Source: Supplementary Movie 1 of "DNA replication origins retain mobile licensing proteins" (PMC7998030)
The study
The authors use dual-beam optical tweezers combined with confocal scanning to watch purified Saccharomyces cerevisiae origin recognition complex (ORC) and MCM helicase on single DNA molecules. There are no cells.

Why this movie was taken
It is one of the example recordings of ORC alone on DNA. A 21.2 kbp linear DNA, not itself labelled, is held at 2 pN between two 1.76-µm polystyrene beads; scans cover the DNA and the bead edges. In the basic protocol, DNA is incubated with 5 nM ORC for 2 min, then imaged in a protein-free channel with flow off. Green is JF549 dye on the Orc3 subunit; labelled protein can also stick to beads. Single panel, one 2D scan every 0.6 s, clock from 0.0 to 161.4 s, scale bar 500 nm. The nucleotide used (ATP or ATPγS), whether Cdc6 was present, and the position of the engineered origin in this view are not stated.

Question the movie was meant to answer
How does the position of DNA-bound ORC behave over time?

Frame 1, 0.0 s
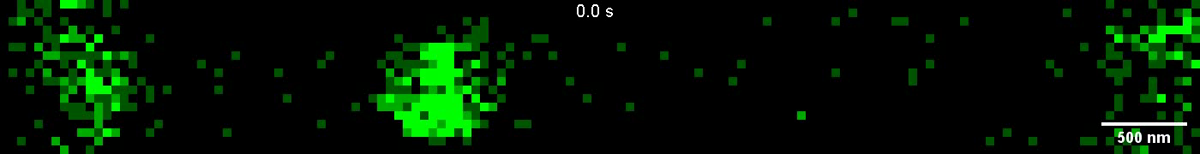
The yeast origin recognition complex (ORC) is a six-subunit ATPase, Orc1 to Orc6, that marks where replication can begin. From other work, ORC partly encircles and bends the DNA, prefers the AT-rich origin consensus but also binds other sequences, and with Cdc6 recruits Cdt1-MCM so that two MCM helicase rings are loaded around the duplex. How it finds an origin, by direct capture from solution or by sliding along DNA, and whether it then stays put, is what tracking its position can test. Here ORC is alone on one naked, unlabelled DNA held taut between two beads, with no nucleosomes to block it. If imaging follows the basic protocol, little free protein remains, so later changes should come mainly from ORC already bound.

At the start, ORC occupies one compact site roughly a third of the way between the beads, reported by JF549 on Orc3; the rest of the DNA shows only scattered photon counts. The weaker signal at both ends is probably ORC stuck to the beads. The focus is about as wide as optical blur allows, which can span over a kilobase, and is saturated, so it could hold one ORC or several. One scan cannot distinguish anchored from mobile ORC, or say whether this is the origin.

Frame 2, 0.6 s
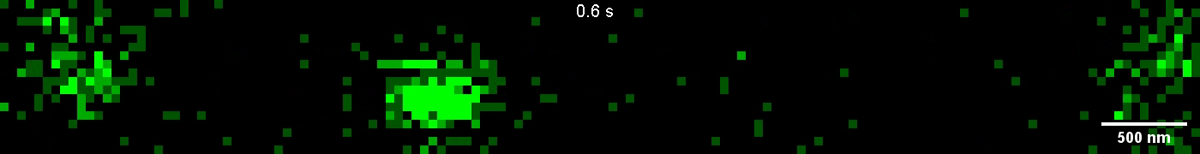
ORC holds the same place on the DNA across this first 0.6 s. The centre of its Orc3 signal has not shifted measurably along the duplex, and no second focus has appeared. What changes is the outline, which is shorter across the DNA axis, with one scan line displaced toward the nearer bead and a dim line beneath it. Because each scan is built line by line, this patchiness probably reflects thermal motion of the protein and its DNA during the scan, perhaps with dye blinking. At 2 pN the duplex is not rigid, and a point along it should fluctuate sideways by tens of nanometres. A brief slide by ORC itself could also displace one line, but one line cannot show that.

Two scans fit either a stably bound complex or diffusion too slow to see yet. Random sliding spreads with the square root of time, so it would need a longer record to emerge.

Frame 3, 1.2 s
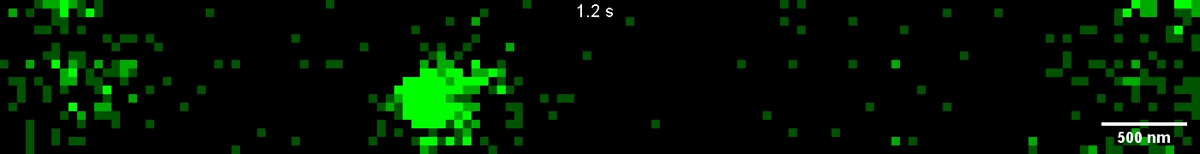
ORC is still bound at the same site after 1.2 s, with no resolved slide, loss or new arrival. The dense core of its Orc3 signal lies slightly nearer the closer bead, while a fainter fringe extends the other way, so the overall centre barely moves. The core's shift is at most about 100 nm, roughly 300 bp of DNA at this tension. That is within what thermal motion of the DNA, photon noise and saturation can produce between scans, so it does not count as a step along the duplex.

The lack of a large displacement makes very fast sliding less likely: a protein diffusing at about 1 kbp²/s would typically spread by some 1.5 kbp, near the length of the scale bar, in this time. A single short track cannot exclude it, and slower diffusion would still be hidden. The patchy signal at the beads fluctuates too, which fits sparse photon counts from stuck protein rather than exchange with the DNA.

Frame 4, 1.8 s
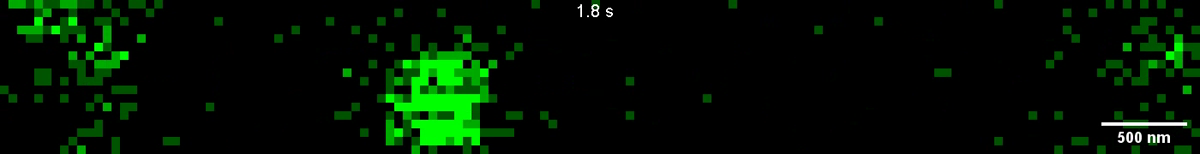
ORC remains bound at the same site. The core and the overall centre of its Orc3 signal both lie within about 10 nm along the duplex (some 30 bp) of the last scan, although the ragged outline has changed. So steady a centre is what a complex held on fluctuating DNA would give; small back-and-forth diffusion is still possible over so short a time.

The signal now drops sharply along two separate scan lines, then recovers in the next line, within at most a few tens of milliseconds. ORC unbinding and rebinding at the same spot that quickly is unlikely with little free protein around. More probably, thermal motion carried the DNA and its ORC briefly out of the scanned line, or the dye blinked. Several dyes would rarely go dark together, so blinking would favour a small number of labelled ORCs, but the dips alone cannot count them.

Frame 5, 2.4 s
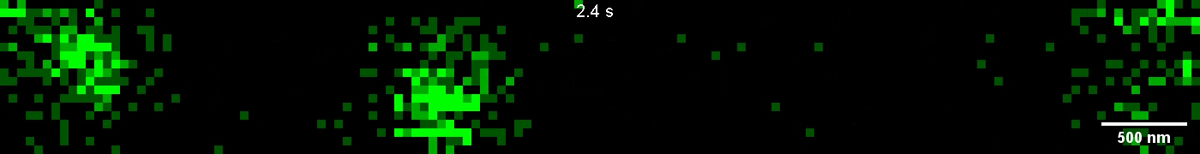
ORC keeps its place on the DNA. The core of its Orc3 signal lies within about 50 nm, or some 150 bp, of its position in the last scan, so there is still no net travel after 2.4 s. Diffusion at 0.1 kbp²/s would typically give about 0.7 kbp, or 200 nm, by now, so sliding at that rate begins to look less likely, though one short track cannot exclude it.

Several adjacent scan lines on one side of the focus are now dim and ragged, while the others stay saturated. The DNA probably moved sideways during the scan, or some dye blinked. The persisting core argues against complete ORC loss.

At the edge of the nearer bead, Orc3 signal is denser and more clustered. It lies about 2 µm from the DNA-bound focus, with no signal trail between them and that focus still present, so it was probably not supplied by ORC sliding off the site. Fluctuating emission from stuck protein, slight bead motion or a new arrival could explain it; one scan cannot tell.

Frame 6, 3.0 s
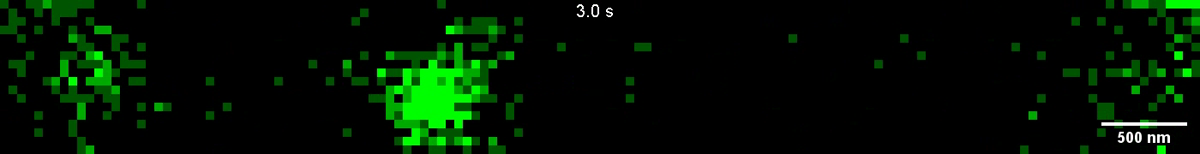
ORC stays bound at the same site, with the core of its Orc3 signal within about 50 nm (some 150 bp) of its last position. The side of the focus that was dim and ragged has partly filled in, giving a denser, more continuous core. That recovery argues that the earlier dimming was reversible, from DNA motion or dye blinking, rather than permanent loss of an ORC or bleaching of its dye. Saturation could still hide a small change in the number of labelled complexes.

The dense Orc3 cluster at the edge of the nearer bead has broken up into sparse counts within one scan. This weakens the idea that new ORC had arrived there and stuck firmly. Fluctuating emission or slight bead motion now looks more likely, though a brief visit by a free complex is possible. No signal links that bead to the DNA-bound focus, so nothing suggests exchange between them.

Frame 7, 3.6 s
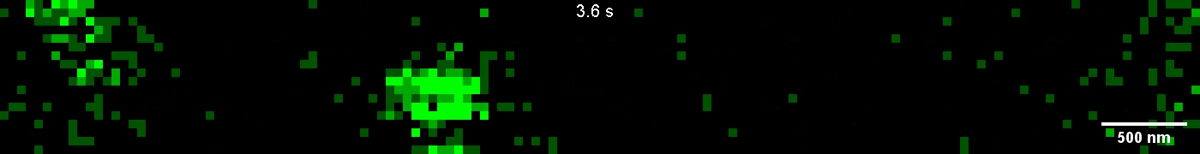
ORC remains bound at the same site, its Orc3 signal still centred within about 50 nm (some 150 bp) of its last position. Over the first 3.6 s the centre has scattered by only about 10 nm (some 30 bp). Sliding at 0.01 kbp²/s would typically give about 0.27 kbp, or 80 nm, so even that slow rate already looks unlikely; only slower movement could hide in this jitter.

One line through the middle of the focus dims between strong neighbours, repeating the rapid, reversible interruptions seen earlier. A separate short line of signal lies roughly 300 nm to the side, at the same place along the DNA. It gives no evidence of sliding. A large sideways excursion of the DNA could contribute, but 300 nm is more than thermal motion alone should give at 2 pN, so a line-scan offset is also possible.

Clustered Orc3 signal has returned at the edge of the nearer bead. Its repeated appearance and fading fit fluctuating emission or bead motion better than a single ORC arrival, though brief exchange with solution is not excluded.

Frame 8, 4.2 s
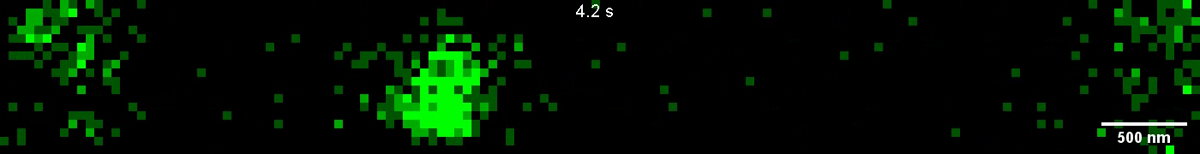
ORC has not moved measurably along the DNA: its Orc3 signal stays centred within about 50 nm (some 150 bp) of its last position. The focus is now fuller, with bright lines spanning about 500 nm across the DNA axis rather than roughly 300 nm, and a wider fringe of sparse counts on both sides. Growth mainly across the duplex is not what sliding would produce. More probably, the labelled complex spent less of this scan dark or out of line, so more of the blurred spot was recorded, with sideways DNA motion perhaps stretching it further.

A second ORC landing at the same site could also add photons, but saturation hides the count and the outline has varied from scan to scan, so only a lasting rise would support that.

The separate line beside the focus has gone, which confirms that it was transient. Orc3 signal at the nearer bead is less clustered but unchanged in total, with no trail linking it to the DNA-bound ORC.

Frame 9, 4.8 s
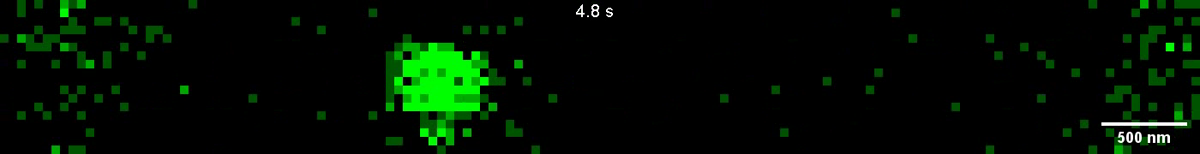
ORC is still held at the same site, with its Orc3 signal centred within about 50 nm (some 150 bp) of its last position and no trail along the DNA in either direction. The wide fringe of sparse counts has largely gone, so it does not look like the start of a slide.

The bright core is more compact, about 400 nm across the DNA axis instead of roughly 500 nm, and slightly longer along the DNA. The broad outline at 4.2 s therefore did not last, which removes that hint of a second ORC landing, although saturation still hides the number of complexes.

On one side, signal falls from a full-width saturated line to faint counts in the very next line, then partly returns. Optical blur alone should fade more gradually, so dye blinking or a brief sideways excursion of the DNA probably cut the focus short. Abrupt loss of most of the signal would favour few active dyes if it is blinking, but the return argues against ORC leaving the DNA.

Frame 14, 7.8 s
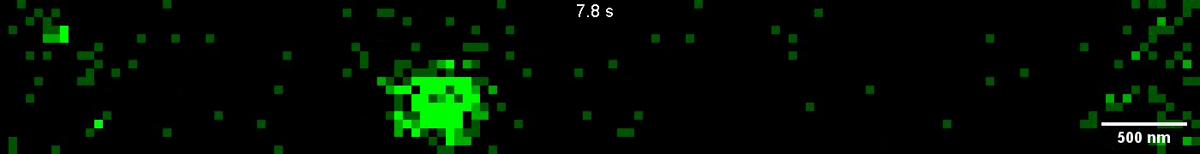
ORC stayed at one site for another 3 s. Along the duplex, its Orc3 signal remains centred within about 50 nm (some 150 bp) of where it was at 4.8 s, with a scatter of only about 10 nm and no run in either direction. Free diffusion at 0.01 kbp²/s would typically give about 0.25 kbp, or 80 nm, over these 3 s, so sliding that fast is increasingly unlikely.

The focus now sits roughly 100 nm to one side across the DNA axis, having wandered back and forth. Sliding would carry ORC along the duplex, so slight bead or DNA drift, with different scan lines going dark, is a better explanation.

The Orc3 signal became patchier around 6.0 s and partly refilled by 7.2 s, so there is no lasting stepwise loss that would indicate dissociation or bleaching of the DNA-bound ORC. Signal on the beads, by contrast, has fallen to less than half of its starting level since the movie began, mostly within the first 5 s at the nearer one, probably because dyes on stuck protein are bleaching. No second focus formed on the DNA, although saturation still hides the number of ORCs at this site.

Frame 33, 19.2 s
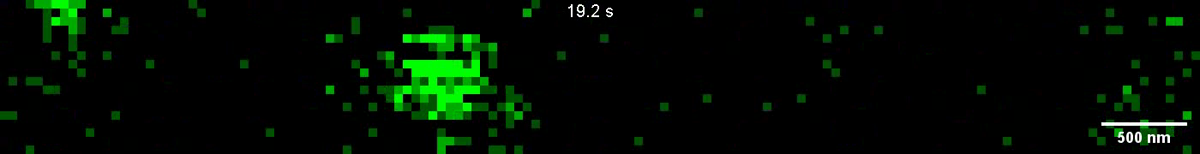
ORC stays anchored over these 11.4 s: its Orc3 signal remains centred within about 50 nm (some 150 bp) along the DNA, including in the scans between, with a scatter of only about 12 nm (some 40 bp). Sliding at 0.01 kbp²/s would typically spread about 0.5 kbp, or 150 nm, so it does not describe this complex. Even tenfold slower movement should have spread about 0.15 kbp, or 45 nm, which looks unlikely too; only slower motion could still be hidden.

The sideways displacement of roughly 100 nm seen at 7.8 s has reversed, supporting DNA or bead motion rather than travel by ORC. The signal broke up near 9.6 s, filled in by 15.6 s, and is again cut by dim lines, so it shows no lasting loss from dissociation or bleaching, though saturation could mask loss of one dye among several.

Such persistence probably reflects contacts that hold ORC on the duplex. A fixed ORC could offer a stable platform for MCM loading, but staying put does not prove that this site is the origin.

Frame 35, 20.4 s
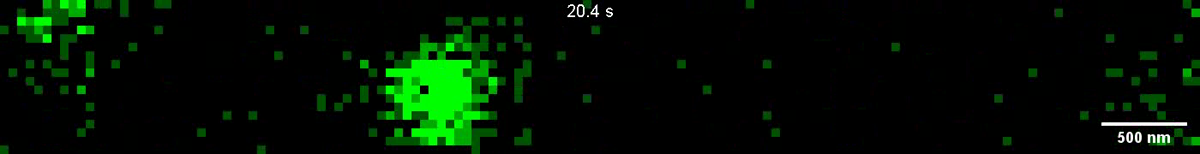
ORC remains at the same site, with its Orc3 signal centred within about 50 nm (some 150 bp) along the DNA through these 1.2 s. The site has refilled: lines that were cut and dim at 19.2 s became a nearly continuous saturated core by 19.8 s. This again argues that the dim lines were reversible, from dye blinking or DNA motion, rather than dissociation or bleaching.

By 20.4 s the focus is longer across the DNA axis, about 500 nm, and its centre sits roughly 100 nm to one side. The DNA, carrying its ORC, has probably wandered sideways again, perhaps with fewer lines lost to blinking. Another ORC landing would also add signal, but the similar broadening at 4.2 s did not last and saturation hides the count, so this is no evidence for it. So short an interval adds little to the limit on slow sliding.

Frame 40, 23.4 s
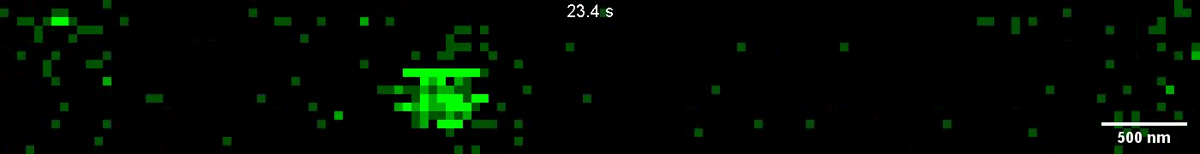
ORC stays on the same site for another 3 s, its Orc3 signal centred within about 50 nm (some 150 bp) along the DNA in every scan. This again fits a held complex rather than one sliding freely.

The signal thins late in the interval. The core is largely filled through 22.2 s, then patchy at 22.8 s. By 23.4 s it spans only about 350 nm across the DNA axis, with one saturated line followed by several below saturation, and the recorded total is about 60% of its average so far, below every earlier scan. That is deeper than the earlier dips that recovered, so bleaching of one dye or departure of one ORC among several becomes a serious possibility. Dye blinking or DNA motion could still cause it, and only a lasting drop would favour loss.

At 21.6 s, a sparse row of counts appeared between the nearer bead and ORC, roughly 350 nm to the side of the focus, and was gone by the next scan. It could be free labelled protein passing by, or noise; its sideways offset argues against ORC sliding along the DNA.

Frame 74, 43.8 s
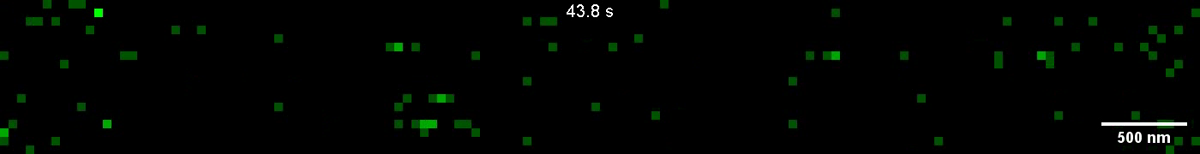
ORC at this site lost signal in two abrupt steps while holding its place. The thinning at 23.4 s proved lasting: Orc3 signal settled at about two thirds of its earlier recorded level (nearer 60% allowing for saturation) and stayed there to 40.2 s, with only passing bright scans such as 39.0 s. A step to a new plateau fits one of two labelled ORCs bleaching or leaving. The centre moved about 30 nm (some 90 bp) away from the nearer bead at the same time, as would happen if two labels some 200 bp apart became one, though a short slide or a small DNA shift could do the same. Otherwise nothing drifted, while sliding at 0.01 kbp²/s would typically spread about 0.9 kbp, or 280 nm, over those 40 s.

Between 40.2 and 40.8 s, nearly all the remaining signal vanished within one scan, and it was still down at 43.8 s. No comparable focus appeared elsewhere, so ORC did not simply slide away. Loss in a single step suggests one active dye. Bleaching, a long dark state or dissociation could each explain it. A few weak counts still cluster at the old position, a little above background, which hints that a labelled ORC is still there in a dim state. Recovery at the same place would favour a dark state over bleaching or departure.

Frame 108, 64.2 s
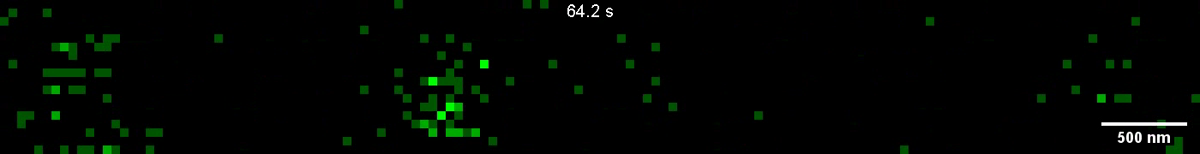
ORC was still at its site, or had been replaced exactly there. After about 9 s of near darkness, Orc3 signal returned between 49.2 and 49.8 s, within about 50 nm (some 150 bp) of the old position, and stayed to 64.2 s. During the dark spell, counts at the site remained about twice the background of the bare DNA, so a labelled ORC probably stayed bound in a very dim state. Recovery at the same place also favours a reversible change in the dye over departure of the only ORC. A new ORC landing there is less likely with little free protein, though a preferred site could recapture one.

The recovered signal is much weaker and steady, at only about a quarter of the level just before the dark spell. One dye had probably been left by then, so loss of another dye alone would not easily give this level. The same dye returning in a dimmer state is a simple explanation; a dimmer second label is also possible. Lasting defocus is less likely, because the spot is no wider than before. The position still shows no drift, whereas sliding at 0.01 kbp²/s would typically spread about 1.1 kbp, or 350 nm, over 64 s.

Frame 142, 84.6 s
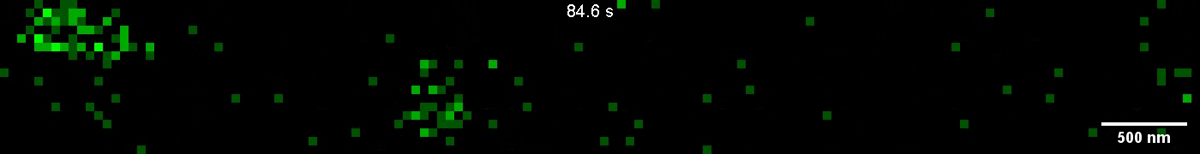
At least one labelled ORC probably still holds the same site, since Orc3 counts cluster there throughout these 20 s, mostly within about 75 nm (some 230 bp) along the DNA. The larger scatter is expected from so few photons: averaged over the interval, the centre agrees with the previous 14 s to within about 10 nm (some 30 bp). Sliding at 0.001 kbp²/s would typically spread about 0.2 kbp, or 60 nm, in 20 s and 0.4 kbp, or 130 nm, over the whole 84.6 s, so even that rate is now unlikely.

The signal rose at 67.8 s, thinned to a few counts at 74.4 s and recovered in the next scan, but these swings are close to what sparse photon counts give around a constant level. It never regained the early saturated core. This weak but level emission, lasting about 35 s, fits a single dim emitter rather than several dyes disappearing one after another.

The nearer bead also regained a dense Orc3 cluster by 84.6 s, but no trail links it to the site, so it is probably fluctuating stuck protein or a new arrival on the bead.

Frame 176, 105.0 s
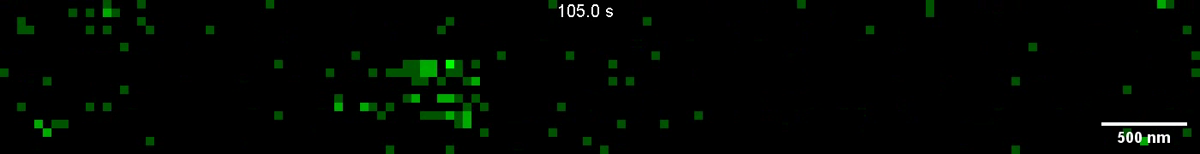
At least one labelled ORC probably remains held at the same site for another 20 s, since Orc3 counts stay clustered mostly within about 75 nm (some 230 bp) along the DNA. Its average position differs from that of the previous interval by only about 20 nm (some 60 bp). Over 105 s, sliding at 0.001 kbp²/s would typically spread about 0.46 kbp, or 140 nm, so it does not fit. The weak emission has kept the same level for over 50 s, which again fits one dim emitter.

At 105.0 s the core is somewhat denser, and a sparse fringe reaches about 500 nm toward the nearer bead. With the core still in place, ORC has not slid as a whole. One mobile ORC among several, a passing free complex or stray counts could produce the fringe, and only persistence would favour movement.

Orc3 signal at that bead stayed raised until about 97 s, then thinned by 101.4-105.0 s, probably through blinking, bleaching or bead motion. Nothing shows transfer to the DNA.

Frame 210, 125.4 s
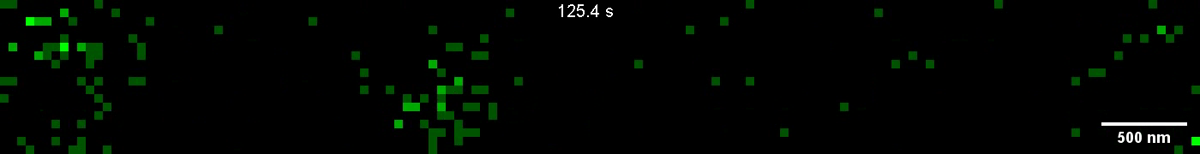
At least one labelled ORC probably still holds its original site: over these 20 s the Orc3 counts keep clustering mostly within about 75 nm (some 230 bp) along the DNA, with no trend toward either bead. The average position has moved back by some 15-20 nm (about 50 bp), undoing the small change of the previous interval, as slight DNA or bead motion would. Sliding at 0.001 kbp²/s would typically spread about 0.5 kbp, or 155 nm, over 125 s.

The fringe toward the nearer bead at 105.0 s was gone by 108.6 s while the main cluster stayed. That favours stray counts or a passing complex over one ORC sliding away from others.

Orc3 emission kept the same low average without regaining its early saturated level. It was fairly dense at 115.2 s and compact at 118.8 s, then scattered over roughly 700 nm across the DNA axis by 125.4 s. Broadening mainly across the duplex in one scan suggests sideways DNA motion, with few photons exaggerating the scatter. Pooled over many scans, the weak spot is no wider than the bright one was, so lasting defocus is an unlikely cause of the low signal; a dimmer dye fits better.

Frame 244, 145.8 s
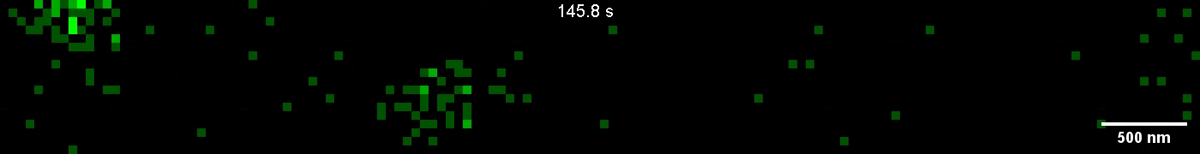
At least one labelled ORC probably still occupies its original site. Over these 20 s the Orc3 counts remain clustered mostly within about 75 nm (some 230 bp) along the DNA, and the average position again differs from the last interval by only about 20 nm (some 60 bp), with no trend toward either bead. After 145.8 s, sliding at 0.001 kbp²/s would typically spread about 0.54 kbp, or 165 nm, so the record continues to favour a held complex.

The broad sideways scatter at 125.4 s narrowed by 129.0 s, so it was transient, as expected from DNA motion or sparse photons. Emission was low at 132.0 and 139.2 s and recovered each time, which argues against ORC leaving at either dip. Such dips are within the spread expected of a weak, steady emitter, so they need no separate cause.

Orc3 signal on the nearer bead was also sparse at those two times, but over the weak phase as a whole the two signals do not rise and fall together. The match is therefore probably chance rather than a shared shift in focus or trap position. The early saturated signal has not returned.

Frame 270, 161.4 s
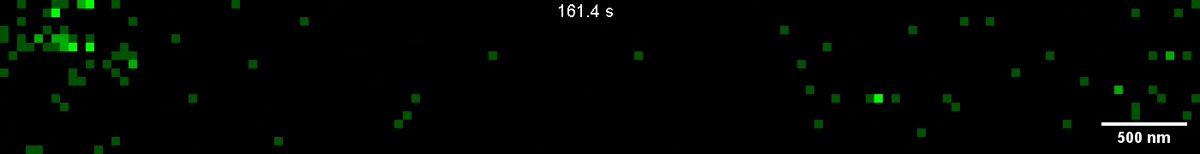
The last detectable ORC goes dark at its original site, after holding it for over 155 s. Its Orc3 signal was still there at 155.4 s, within about 75 nm (some 230 bp) of its earlier position, fell to a few counts by 156.0 s and was absent from 156.6 to 161.4 s. Loss within a single scan, without gradual spread along the DNA, fits one remaining active dye. Bleaching or dissociation could each explain it. A dark state is also possible, since the site recovered after a similar fade near 41 s, but this time not even weak residual counts remain and the record ends too soon to tell. Signal persists on the nearer bead, making general loss of focus less likely.

In the very scan where the site went dark, a bright streak lay on one scan line along the DNA axis, about 1.3 µm (some 4 kbp) toward that bead, then vanished. At 156.6 s another short streak appeared at the bead edge. No other streak this bright crossed the bare DNA in the record, so the timing makes departing ORC a fair possibility. The streak is brighter than any line from the fading ORC, though, and no track connects them, so an unrelated labelled protein passing by could also explain it.

While visible, ORC behaved as a stationary complex. Only extremely slow sliding remains possible, and the record cannot show whether the site is the origin.

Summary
ORC is the six-subunit ATPase that, in other work, marks replication start sites and, with Cdc6, recruits Cdt1-MCM for helicase loading. Here ORC alone occupied one site on a naked DNA, about a third of the way between the beads, from 0.0 s until 155.4 s. Its Orc3 signal scattered by only 10-20 nm (some 30-60 bp) along the DNA while strong, and by about 30 nm (some 100 bp) per scan once sparse. Patchy, reversible dimming probably came from dye blinking and thermal DNA motion. On top of this the signal changed in abrupt steps: it fell to about 60% at 22.8-23.4 s and stayed there, nearly vanished between 40.2 and 40.8 s, returned at the same place by 49.8 s at about a quarter of its previous level, kept that level for over 100 s, and was lost between 155.4 and 156.0 s. The first step probably marks loss of one of two labelled ORCs; the rest fits one remaining label going dark, returning dimmer, and finally bleaching, leaving or going dark. Contacts with the duplex probably held ORC still, which would suit a landing platform for MCM, though no loading was tested here.

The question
While detectable, this DNA-bound ORC neither slid steadily nor visibly hopped to another site. Scans at 0.0, 3.0 and 19.2 s show a strong, stationary focus, and 64.2 s shows the weaker signal at the same place. The spread of positions does not grow with time. Free diffusion at 0.01 kbp²/s should have spread about 1.7 kbp (roughly 550 nm) by 150 s and is excluded; 0.001 kbp²/s is also excluded, and the whole track allows at most about 2 × 10⁻⁴ kbp²/s. Another recording from the same study shows what mobility looks like: there ORC wandered about 2.5 µm (some 8 kbp) in 25 s. In related work on ORC, slow and fast populations average about 0.005 and 0.15 kbp²/s, individual values reach far lower, and the fast one predominates when the origin is mutated (PMC10593741). This complex is at the slow end, which suits origin binding but does not prove it. The movie answers clearly for this focus but only partly for ORC in general: it is one DNA, a dark gap breaks the track, nucleotide and origin position are unknown, and the frame at 161.4 s cannot separate bleaching from departure.

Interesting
First, two ORCs probably shared one site at the start. Signal fell in a single lasting step near 23 s, its centre shifting about 30 nm (some 90 bp), to roughly the level at which the mobile ORC of the other recording disappears in one step. Two labels some 200 bp apart would explain both changes. A pair could matter for loading two MCM rings, although in other single-molecule work one ORC usually recruits both (PMC8828053). Confidence is moderate, because saturation affects brightness and a small slide or DNA shift could move the centre. Unsaturated step counting, or two-colour ORC, would test it.

Second, the site went almost dark from 40.8 to 49.2 s and recovered in place, at about a quarter of its former level. Faint counts stayed at the site meanwhile, so a dye in a dim state is likelier than ORC leaving and a new one landing, but recapture at a preferred site is possible. Confidence is moderate. Surface-fixed ORC would measure such dye states, and adding differently coloured ORC would reveal exchange.

Third, no other lasting focus formed on about 21 kbp of DNA, which could mean sequence preference or simply sparse binding. Confidence is low from one molecule. Mapping many foci against the known sequence, with mutated origins and different nucleotides, would test it.

